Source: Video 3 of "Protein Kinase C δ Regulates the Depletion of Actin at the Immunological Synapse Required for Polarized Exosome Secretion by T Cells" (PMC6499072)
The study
The authors use human Jurkat T cell clones with normal or shRNA-reduced PKCδ, let them meet Raji B cells carrying the superantigen SEE so that an immune synapse can form, and test what PKCδ does in secretory traffic, actin organisation, exosome secretion and T cell survival.

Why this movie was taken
It follows single T cells for hours to accompany flow cytometry measurements. Top row: C3 (control shRNA clone). Bottom row: P6 (PKCδ shRNA clone). Both express GFP-tagged mouse PKCδ, which resists the shRNA. Left panels: GFP-PKCδ (green) and CMAC dye labelling the Raji cells (blue). Right panels: transmitted light merged with CMAC. Time-lapse microscopy; clock printed in minutes, 0 to 355 in the top row, about 4 min per frame if evenly spaced. The bottom row is blank in the last frame, so it probably stops earlier. Red arrows were added by the authors. No scale given.

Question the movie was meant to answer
Do the shape and condition of the GFP-PKCδ-expressing T cells change over hours with SEE-pulsed Raji cells, when, and do C3 and P6 cells differ?

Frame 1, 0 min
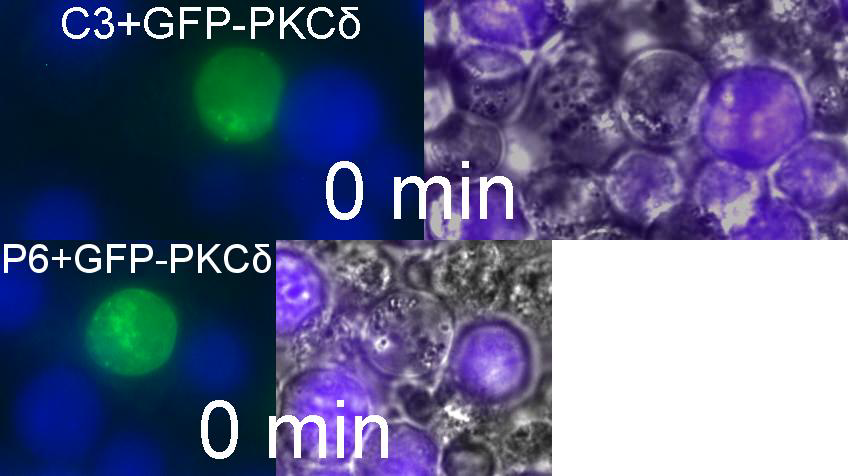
Two Jurkat T cells, one from the control clone C3 and one from the PKCδ-silenced clone P6, sit among Raji B cells marked by CMAC. SEE bridges MHC class II on the Raji cell to the T cell receptor, so contact can trigger signalling. In T cells generally, this produces diacylglycerol, which can recruit PKCδ to membranes, while actin reorganises and the centrosome and secretory vesicles move toward the synapse. Sustained stimulation can also end in activation-induced cell death, and PKCδ has pro-apoptotic roles in other settings. Because the shRNA-resistant GFP-PKCδ is in both clones, the P6 cell tests what happens when the kinase is put back, rather than when it is missing.

At the start both T cells are rounded and look intact, with smooth outlines and no blebs. The C3 cell abuts a large Raji cell and is slightly flattened there, but its GFP-PKCδ is mostly diffuse, with a few bright puncta away from the contact's centre. The P6 cell lies close to a Raji cell; its GFP-PKCδ is granular over one half and smoother over the other, probably the nucleus, with a faint rim. Neither cell concentrates the kinase at a contact, so a mature synapse is not evident.

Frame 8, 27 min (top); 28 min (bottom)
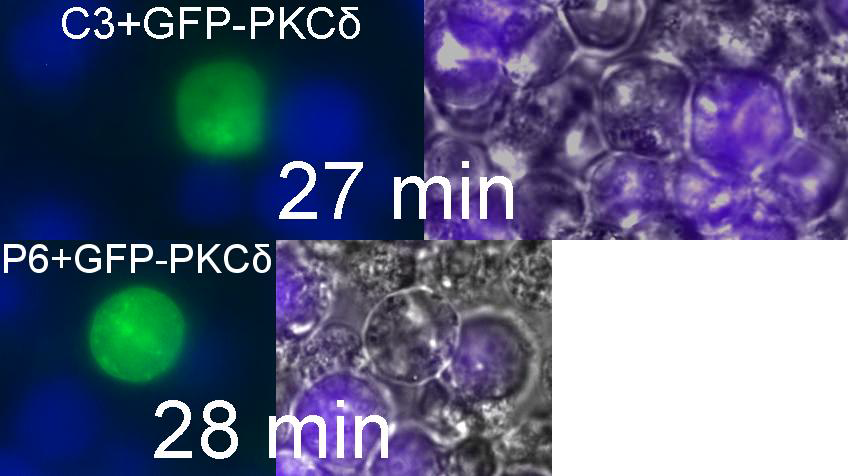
Both T cells tighten their contact with a Raji cell, but neither builds a band of GFP-PKCδ there. The P6 cell, only close to its neighbour at the start, is pressed against it by about 16 min and stays attached, with the Raji cell's near side flattened or indented around it. The C3 cell keeps its existing contact and becomes more box-shaped, with a straight face toward the large Raji cell. Adhesion, probably integrin-based, and actin-driven spreading could produce these broad contacts, although crowding by neighbours could also square off the C3 cell.

Most GFP-PKCδ is diffuse in C3, but a group of bright puncta sits among the dark granules in the half facing the smaller Raji cell, and single spots mark the ends of the straight face at 3–15 min. All of these blur together by 23–27 min, so they probably left the focal plane rather than dispersed. In P6 the coarse granularity gives way to a more even signal with scattered puncta, while the brightest area stays on the side away from its Raji partner. Recruitment to the synapse may be brief, weak or hidden by the large cytosolic pool, so these contacts do not prove signalling. Both cells remain smooth-edged and unblebbed, with no sign of death or a clear clone difference in condition.

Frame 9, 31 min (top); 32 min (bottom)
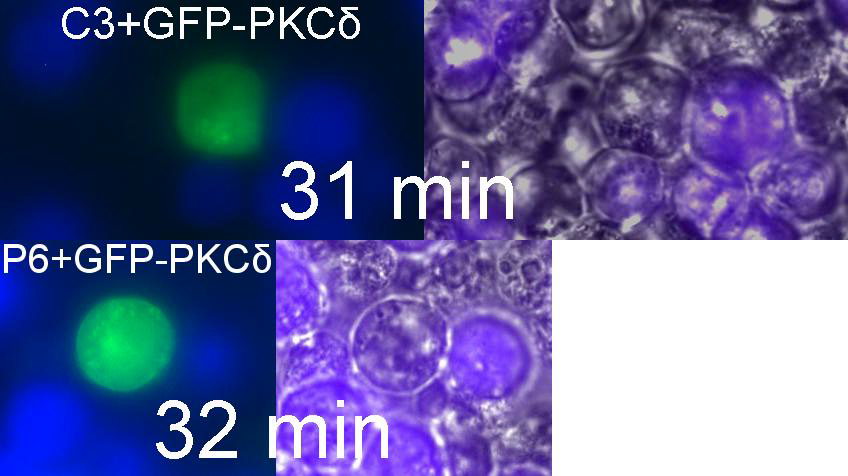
The P6 T cell seems to loosen its contact with the Raji cell without letting go. In transmitted light the Raji cell's near side, indented at about 20 min, has been rounding out since about 24 min, and now a brighter seam separates the two cells along the face where they still touch. A contact that relaxes over roughly ten minutes is probably adhesive and still adjustable rather than a locked, mature synapse. The T cell could be actively withdrawing or rolling, but a push from crowding neighbours or a small focus change could look similar.

GFP-PKCδ in P6 remains spread through the cell, with a brighter area on the side away from the partner and scattered puncta, and does not gather at the remaining contact. The stronger CMAC across the whole P6 field, including the background, is a new, brighter CMAC picture rather than dye transfer into the T cell; CMAC is renewed only about every 16–20 min, so its outlines cannot time contact changes from one frame to the next.

The C3 cell keeps its straight face toward the large Raji cell and its mostly diffuse kinase. Both T cells remain smooth and unblebbed.

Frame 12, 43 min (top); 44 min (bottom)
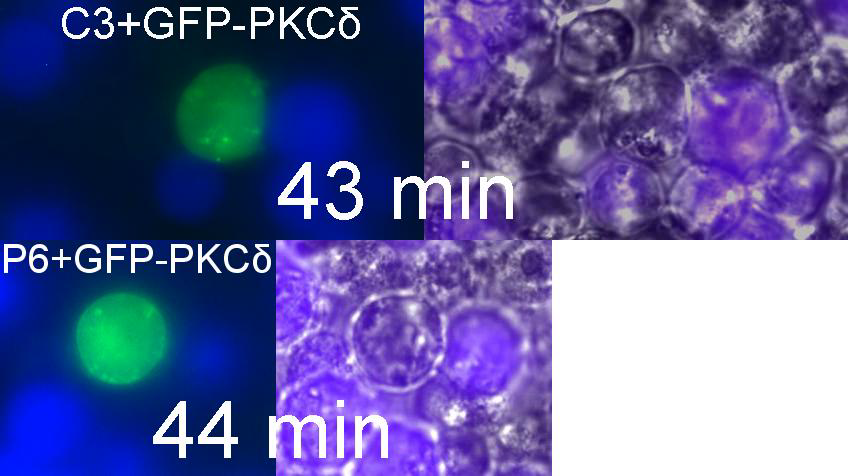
The C3 T cell's GFP-PKCδ puncta come back into view where they lay before, which points to a lasting compartment rather than a new one. The group in the half facing the smaller Raji cell was distinct until about 19 min and blurred at 23–31 min; by 39 min it is sharp again, with further spots at the cell edge, and at 43 min it still overlies the cluster of vesicles or granules seen in transmitted light. Refocusing probably explains the return. Some of the kinase may be bound to endosomal or secretory membranes, which would fit its proposed role in traffic, but without an organelle marker this is a guess. The cluster does not face the middle of the large Raji contact, so polarisation toward that contact is not evident, although single spots lie at the Raji-facing edge. C3 keeps its flat face there while its free side rounds.

The P6 cell also shows clearer peripheral puncta over a still diffuse pool. It shifts slightly but stays attached to its Raji cell, so the earlier loosening did not lead to detachment. Neither cell blebs or shows signs of dying.

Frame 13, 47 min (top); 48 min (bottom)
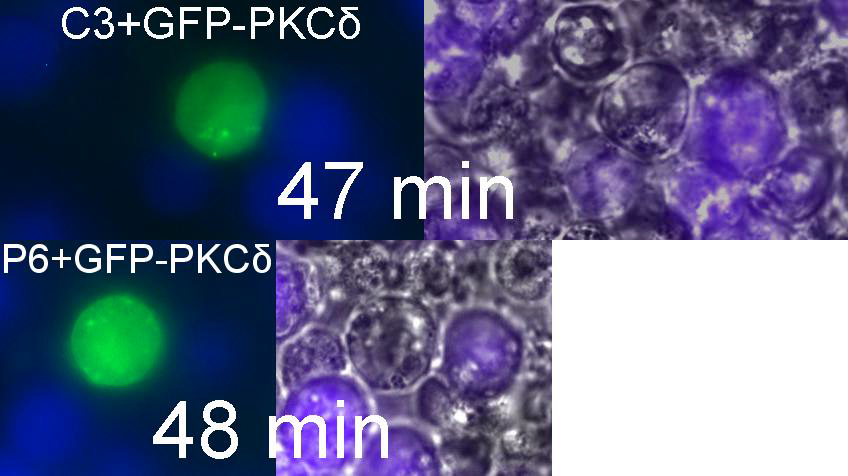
The C3 T cell keeps its GFP-PKCδ puncta grouped in the half facing the smaller Raji cell, including one spot right at the edge, and the granule cluster seen in transmitted light is still on that side. Having been there since the start, the group behaves as a real, stable membrane compartment, although its identity remains unknown. Most of the kinase is still diffuse and no band lines the large Raji contact. The C3 outline rounds slightly in fluorescence while the cell stays beside that Raji cell.

The P6 T cell has moved a little further from its Raji partner, leaving a slightly wider bright seam between them, and still lies against a smaller, faintly CMAC-positive cell on its other side, as it has since about 16 min. This fits a weak, adjustable adhesion, but full detachment is not clear. Small dark vesicles stand out near its lower edge, probably because focus changed, so they are not evidence of vacuolation. Both cells remain unblebbed and look viable.

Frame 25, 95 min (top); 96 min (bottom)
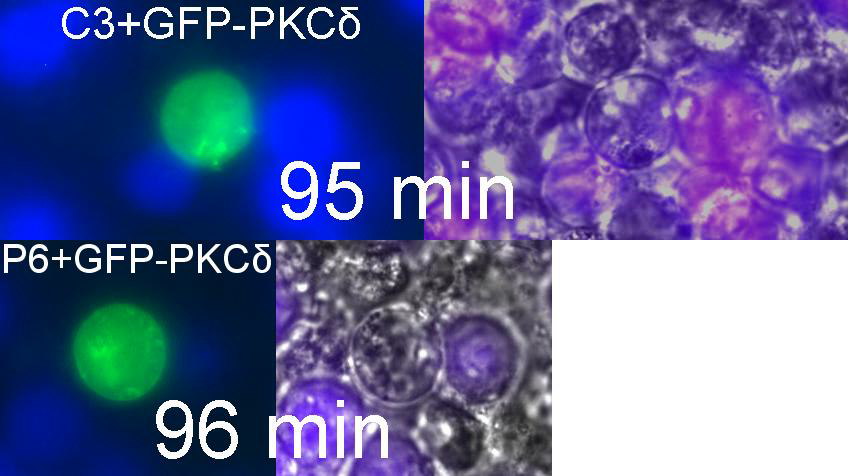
Over this interval of about 48 min, both T cells remain engaged and alive, and each holds a pool of GFP-PKCδ away from the middle of its contact with its main Raji partner. The P6 cell closes the seam with its partner by 64 min and stays pressed against it, the two centres about a fifth closer at 80 min than at 48 min, so its earlier loosening was temporary. Its bright area of kinase has lain on the side away from that partner since the start; from about 72 min it tightens into a compact patch, still visible but less compact at 96 min. This may be a Golgi or endosomal pool near the centrosome; if so, it has not polarised to this Raji cell.

The C3 cell keeps its puncta for the whole interval in the half facing the smaller Raji cell, supporting a stable membrane compartment. A small spot also persists at the edge facing the large Raji cell, but it never widens into a band, so any recruitment there is minor. The jump in CMAC at 83 min and in GFP at 95 min looks like altered exposure or display, so it does not show kinase accumulation. C3 rounds somewhat, but neither cell blebs or shrinks.

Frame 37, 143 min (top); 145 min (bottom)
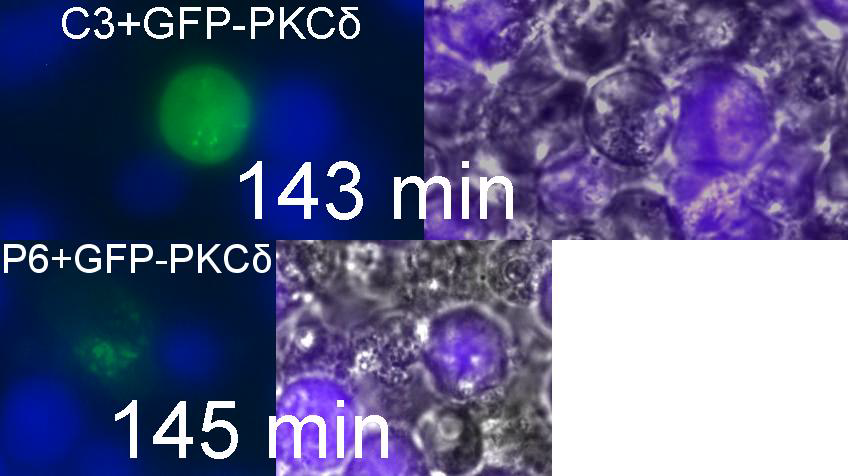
The P6 T cell dies while the C3 cell stays intact. P6 is still round and smooth at 109 min; by 113 min it has pushed out a large, pale GFP-filled bleb on the side away from its Raji partner, and its body is irregular and granular at the authors' arrow. The change therefore takes less than about 4 min. Abrupt blebbing suggests that membrane detached from the cortex, either through actomyosin contraction, as in apoptosis, or through swelling of a failing cell, because the bleb is single, smooth and persistent. GFP-PKCδ falls by about 40% within the first 8 min and by about three quarters by 145 min, while the body shrinks to roughly two-thirds of its former width, leaving a granular remnant with dim puncta. Leakage through a permeable membrane probably removed the cytosolic pool, leaving kinase bound to membranes or aggregates; bleaching would not explain the collapse.

Activation-induced apoptosis progressing quickly to secondary necrosis fits, but caspase activity and membrane integrity are not measured, and phototoxicity or transfection stress could contribute. The partner Raji cell remains round and CMAC-positive.

C3 keeps its smooth outline and its grouped puncta; its brightness flickers without a lasting loss. One cell per clone cannot establish a PKCδ effect, especially since both express the kinase.

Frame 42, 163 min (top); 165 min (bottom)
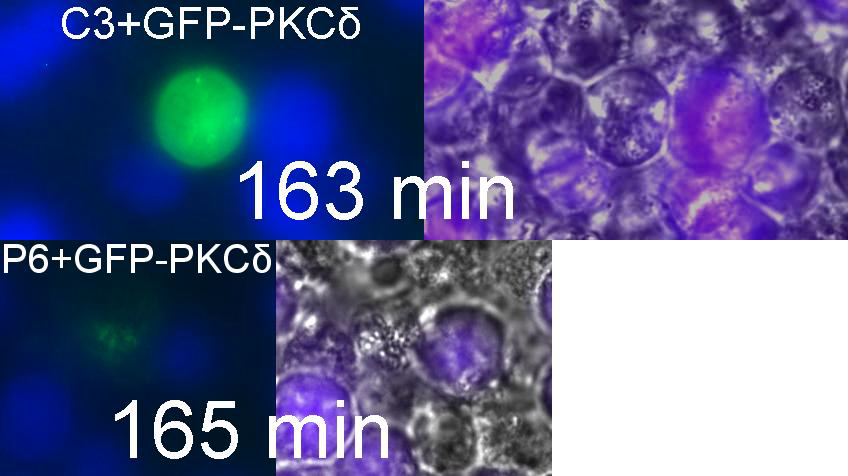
The P6 T cell has passed its active dying phase and persists as a granular corpse beside its Raji partner. The remnant makes no new blebs and never recovers a smooth outline, and its remaining GFP-PKCδ fades by about another third over 20 min. The membrane-bound or aggregated kinase is probably being degraded or slowly released, although focus drift and bleaching could contribute, since CMAC in the Raji cells also dims. The partner Raji cell stays in place, its outline a little less regular by 165 min, and no engulfment of the corpse is evident.

The C3 cell remains round, smooth and unblebbed, but its GFP-PKCδ puncta become less clustered. The group facing the smaller Raji cell thins out, while the single spots seen earlier at the opposite edge and at the large Raji contact remain. Vesicles may be redistributing, or the focal plane may have shifted off the group; no band forms at the synapse. The brighter GFP at 155 and 163 min is undone in between, at 159 min, so it is flicker and does not report more kinase.

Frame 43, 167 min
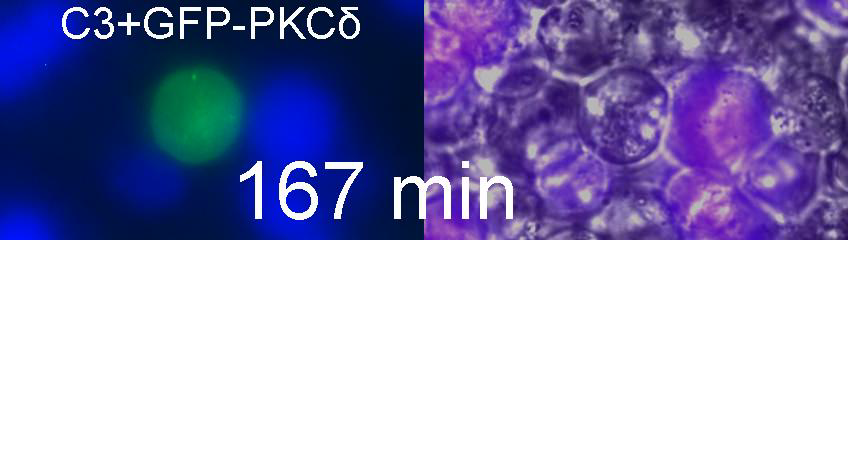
The C3 T cell remains alive after the P6 recording ends. Its outline is still smooth and round beside the large Raji cell, its refractile granules are retained, and it shows no bleb or shrinkage. GFP-PKCδ dims evenly across the cell within 4 min, reversing the brighter signal at 163 min. When P6 lost its kinase, the cell blebbed and collapsed first; C3 does neither, so this drop is probably more illumination or display flicker rather than leakage or degradation. One spot persists at the edge away from the large Raji contact, and a faint brighter area lies nearer the cell centre, probably membrane-associated kinase. No band lines the contact.

The empty lower row is the end of P6's recording, not disappearance of its corpse, which was still there at 165 min. From here C3 has no partner for comparison, so its survival beyond this point says little about a clone difference.

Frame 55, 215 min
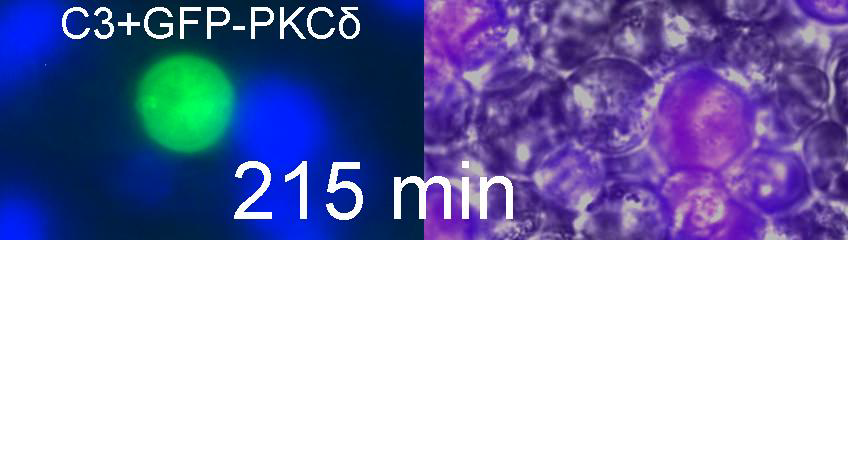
The C3 T cell survives another 48 min beside its large Raji partner, remaining round, smooth-edged and unblebbed. The two cells shift together and stay close in transmitted light, so the association persists, although crowding may help hold them. GFP-PKCδ brightens at 171 min, falls, brightens again at 183 min, declines and brightens once more at 215 min without a matching change in cell condition. This reversibility supports flicker rather than leakage or new synthesis, and shows that the dimming at 167 min was not a lasting loss.

The kinase's small membrane-associated pool seems more mobile than its earlier grouping suggested. The spot at the cell's upper edge fades from view after 191 min, a spot at the Raji contact shows until about 199 min, and from about 187–195 min a small cluster appears at the edge opposite the Raji cell, where it still lies at 215 min. Vesicle traffic or cell rotation could do this, as could refocusing. The diffuse signal is also somewhat stronger in the Raji-facing half, probably because the nucleus occupies the other half, but no narrow band lines the contact, so sustained synaptic recruitment remains unsupported.

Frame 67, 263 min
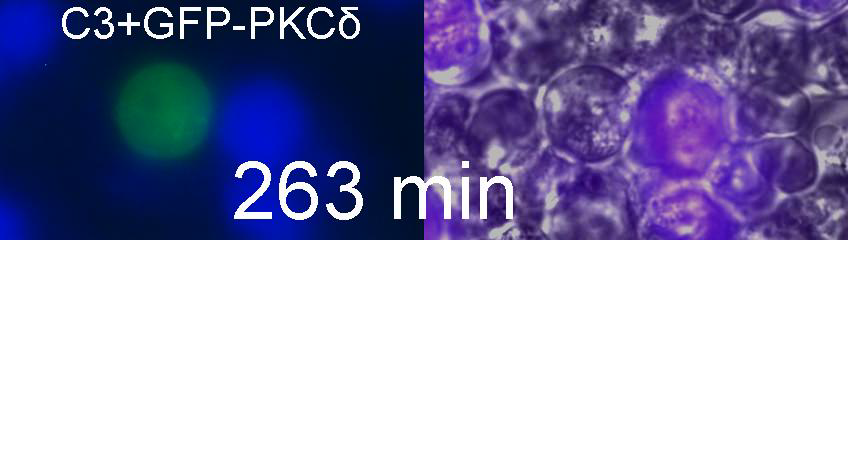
The C3 T cell survives to 263 min without the blebbing, shrinkage or collapse that marked death in P6. It stays round and smooth-edged, and refractile granules remain inside it. In transmitted light the T cell and its large Raji partner drift the same way and still abut each other, so the association has lasted over four hours. The narrow dark gap between their fluorescence at 263 min does not show loosening: the CMAC picture dates from about 247 min, while the T cell has since drifted on.

A small GFP-PKCδ pool stays at the edge opposite the large Raji cell: a cluster at 215 min and again at 231–243 min, then one sharp spot at 247–259 min that is not visible at 263 min. This suggests a membrane compartment, perhaps endosomal, on the far side and moving in and out of focus; it has not polarised toward this Raji cell. The diffuse kinase dims and recovers repeatedly, so the low signal at 263 min, no lower than at 223 min, is probably flicker, not loss.

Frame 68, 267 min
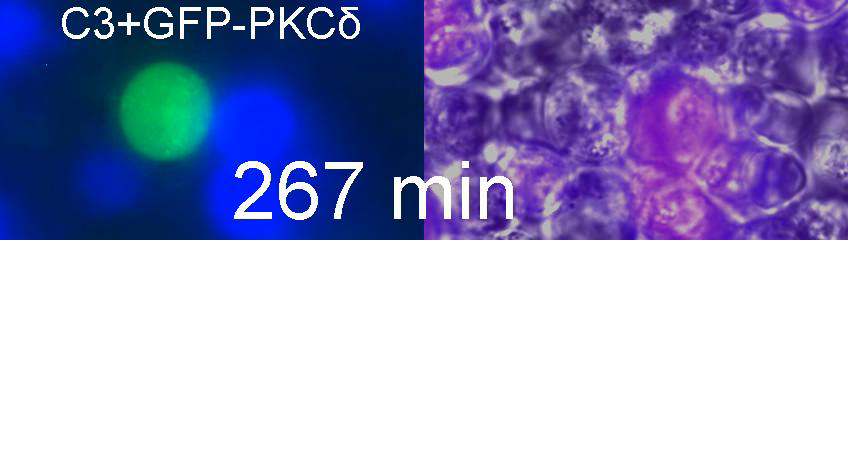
The C3 T cell stays alive and in place beside its large Raji partner, and its diffuse GFP-PKCδ recovers, about doubling within 4 min. A cell that had leaked its kinase could not refill so fast, so the dim signal at 263 min was not a loss. Neither cell moves appreciably in transmitted light. The fluorescent edges meet again only because a new CMAC picture replaces the one held since about 247 min, so this is not a fresh approach by the Raji cell and says nothing new about adhesion.

The kinase is again somewhat stronger in the Raji-facing half, with fine puncta there and near the lower edge, but no band lines the contact. The blue-tinged T cell edge is probably CMAC glare from the Raji cell, not dye uptake. The cell remains round and unblebbed in fluorescence; its blurrier, more granular look in transmitted light probably reflects focus, not early death.

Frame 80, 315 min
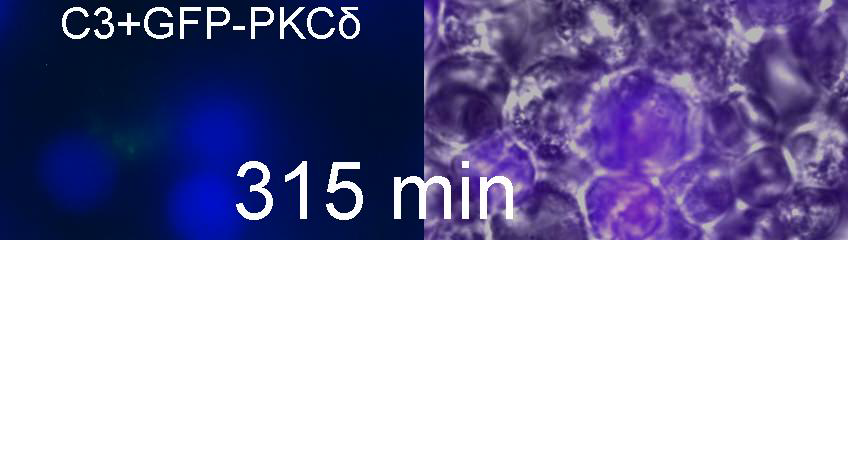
The C3 T cell now dies too, ballooning and losing its diffuse GFP-PKCδ within about 8 min. At 271 min its rim is sharp and at 275 min it is still round in fluorescence, with GFP near the low end of its earlier flicker. By 279 min, at the authors' first arrow, the kinase fills a larger, pale dome about 15–20% wider than the cell had been, its total signal has nearly halved, and granules and bright puncta are packed along the lower edge. By 283 min the dome is almost empty of kinase, leaving a crescent of puncta where fine puncta lay before, although a faint rim of the dome remains in transmitted light. CMAC was not re-imaged during the collapse, but the change of shape rules out simple flicker. The plasma membrane probably lifted away or swelled and then became permeable, releasing cytosolic kinase while membrane-bound or aggregated kinase stayed behind.

The pattern resembles P6, which also filled a pale bleb before fading, but C3 empties within minutes rather than over about 30 min, suggesting faster lysis. The authors' arrows probably mark the same blebbing and shrinkage in both. Later dimming of the puncta goes with loss of focus. C3 outlived P6 by well over two hours, but one cell each cannot establish a clone difference.

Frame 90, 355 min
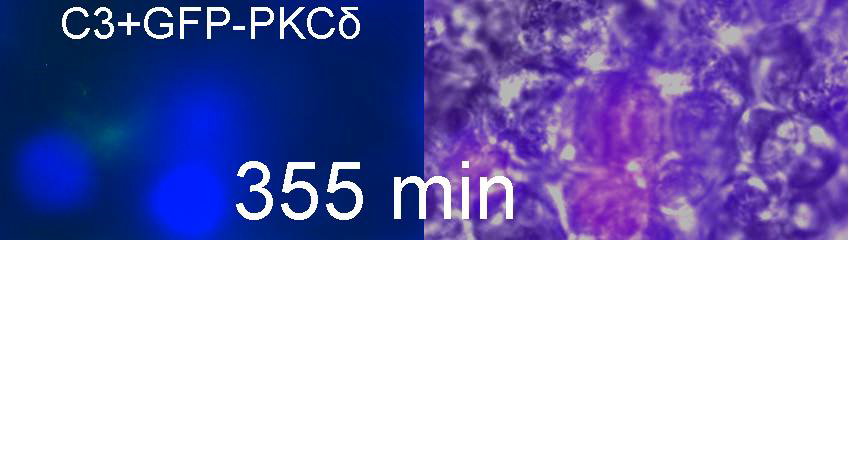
The C3 T cell stays dead through the end of the recording and does not regain a rounded cytosolic GFP-PKCδ signal. A faint, fuzzy patch of the kinase persists between the Raji cells more than an hour after the cell emptied, with a small spot that comes and goes near the remnant's far edge. This residue is probably attached to membranes or aggregates in the corpse, although weak autofluorescence of dead material could contribute. It looks slightly brighter late on, when the background rises too, so this is imaging rather than new kinase.

The Raji cells drift together with the remnant and keep their CMAC, with no clear engulfment; blurred focus prevents judging their health at 355 min.

Both GFP-PKCδ-expressing T cells therefore died, P6 with blebbing by 113 min and C3 with ballooning by 279 min. The difference in timing and speed of emptying could be cell-to-cell variation, and the movie alone cannot assign either death to PKCδ or SEE.

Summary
SEE carried by Raji cells can engage the T cell receptor, and sustained signalling can end in activation-induced death; whether PKCδ promotes this here is what the study asks, and the same group later summarised it as controlling polarised exosome traffic and this form of death (PMC11527432). Both GFP-PKCδ-expressing T cells began round, smooth and unblebbed. They stayed close to Raji partners; P6's contact tightened by 16 min, loosened to 48 min and closed again by 64 min, which suggests adjustable adhesion. The kinase remained mostly diffuse, with puncta or patches away from the main contact and no sustained band along it, only a small spot at C3's Raji-facing edge.

P6 then died: round at 109 min, by 113 min it had a large GFP-filled bleb and an irregular body. It lost about three quarters of its GFP signal by 145 min and shrank to a granular remnant. C3 stayed rounded until 275 min; by 279 min its kinase filled a larger, pale dome, and by 283 min almost only puncta were left, persisting to 355 min. Loss of cytosolic kinase with retention of puncta probably reflects membrane permeabilisation. Reversible brightness changes before then were mostly imaging flicker.

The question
The movie answers this partly. Both cells changed from smooth and round to granular remnants, so both died: P6 from between 109 and 113 min, collapsed by about 145 min; C3 from between 275 and 279 min, emptied by 283 min. The 163/165 min frames show the contrast best, with C3 intact and P6 a corpse; 271 and 283 min bracket C3's death. P6 died over two and a half hours earlier but emptied more slowly. The authors present these cells as representative of at least 35 synapses per clone, but one cell per clone cannot itself show that the clones differ. Both express the kinase, and there is no unpulsed or GFP-only control here, so the deaths cannot be assigned to PKCδ, SEE or imaging stress.

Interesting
1. GFP-PKCδ pools lay away from the middle of the main Raji contact from the start, in C3 as puncta over a granule cluster until about 155 min and in P6 as a bright area on the far side, most compact at 72–92 min. This could be an endosomal or Golgi pool that failed to polarise; in a companion movie the authors mark GFP-PKCδ accumulations with polarised, CD63-labelled multivesicular bodies. I am fairly sure of the position, unsure of its identity. Co-imaging CD63, Golgi and centrosome markers in three dimensions would test it.

2. Both cells formed a pale, kinase-filled bleb or dome within one frame interval before emptying, P6 over about 30 min and C3 within about 8 min. The same process may have run at different speeds, with membrane failure following blebbing closely, or C3 may have lysed more directly. Confidence is low with 4 min sampling. Faster imaging with annexin V, a caspase reporter and propidium iodide, with and without caspase inhibitor, would help.

3. Punctate GFP-PKCδ outlasted the diffuse pool in both remnants. Membrane-bound or aggregated kinase may resist release. I am confident of the residue, not its cause. Comparing free GFP and a membrane-binding mutant after controlled permeabilisation, with autofluorescence controls, would distinguish these.

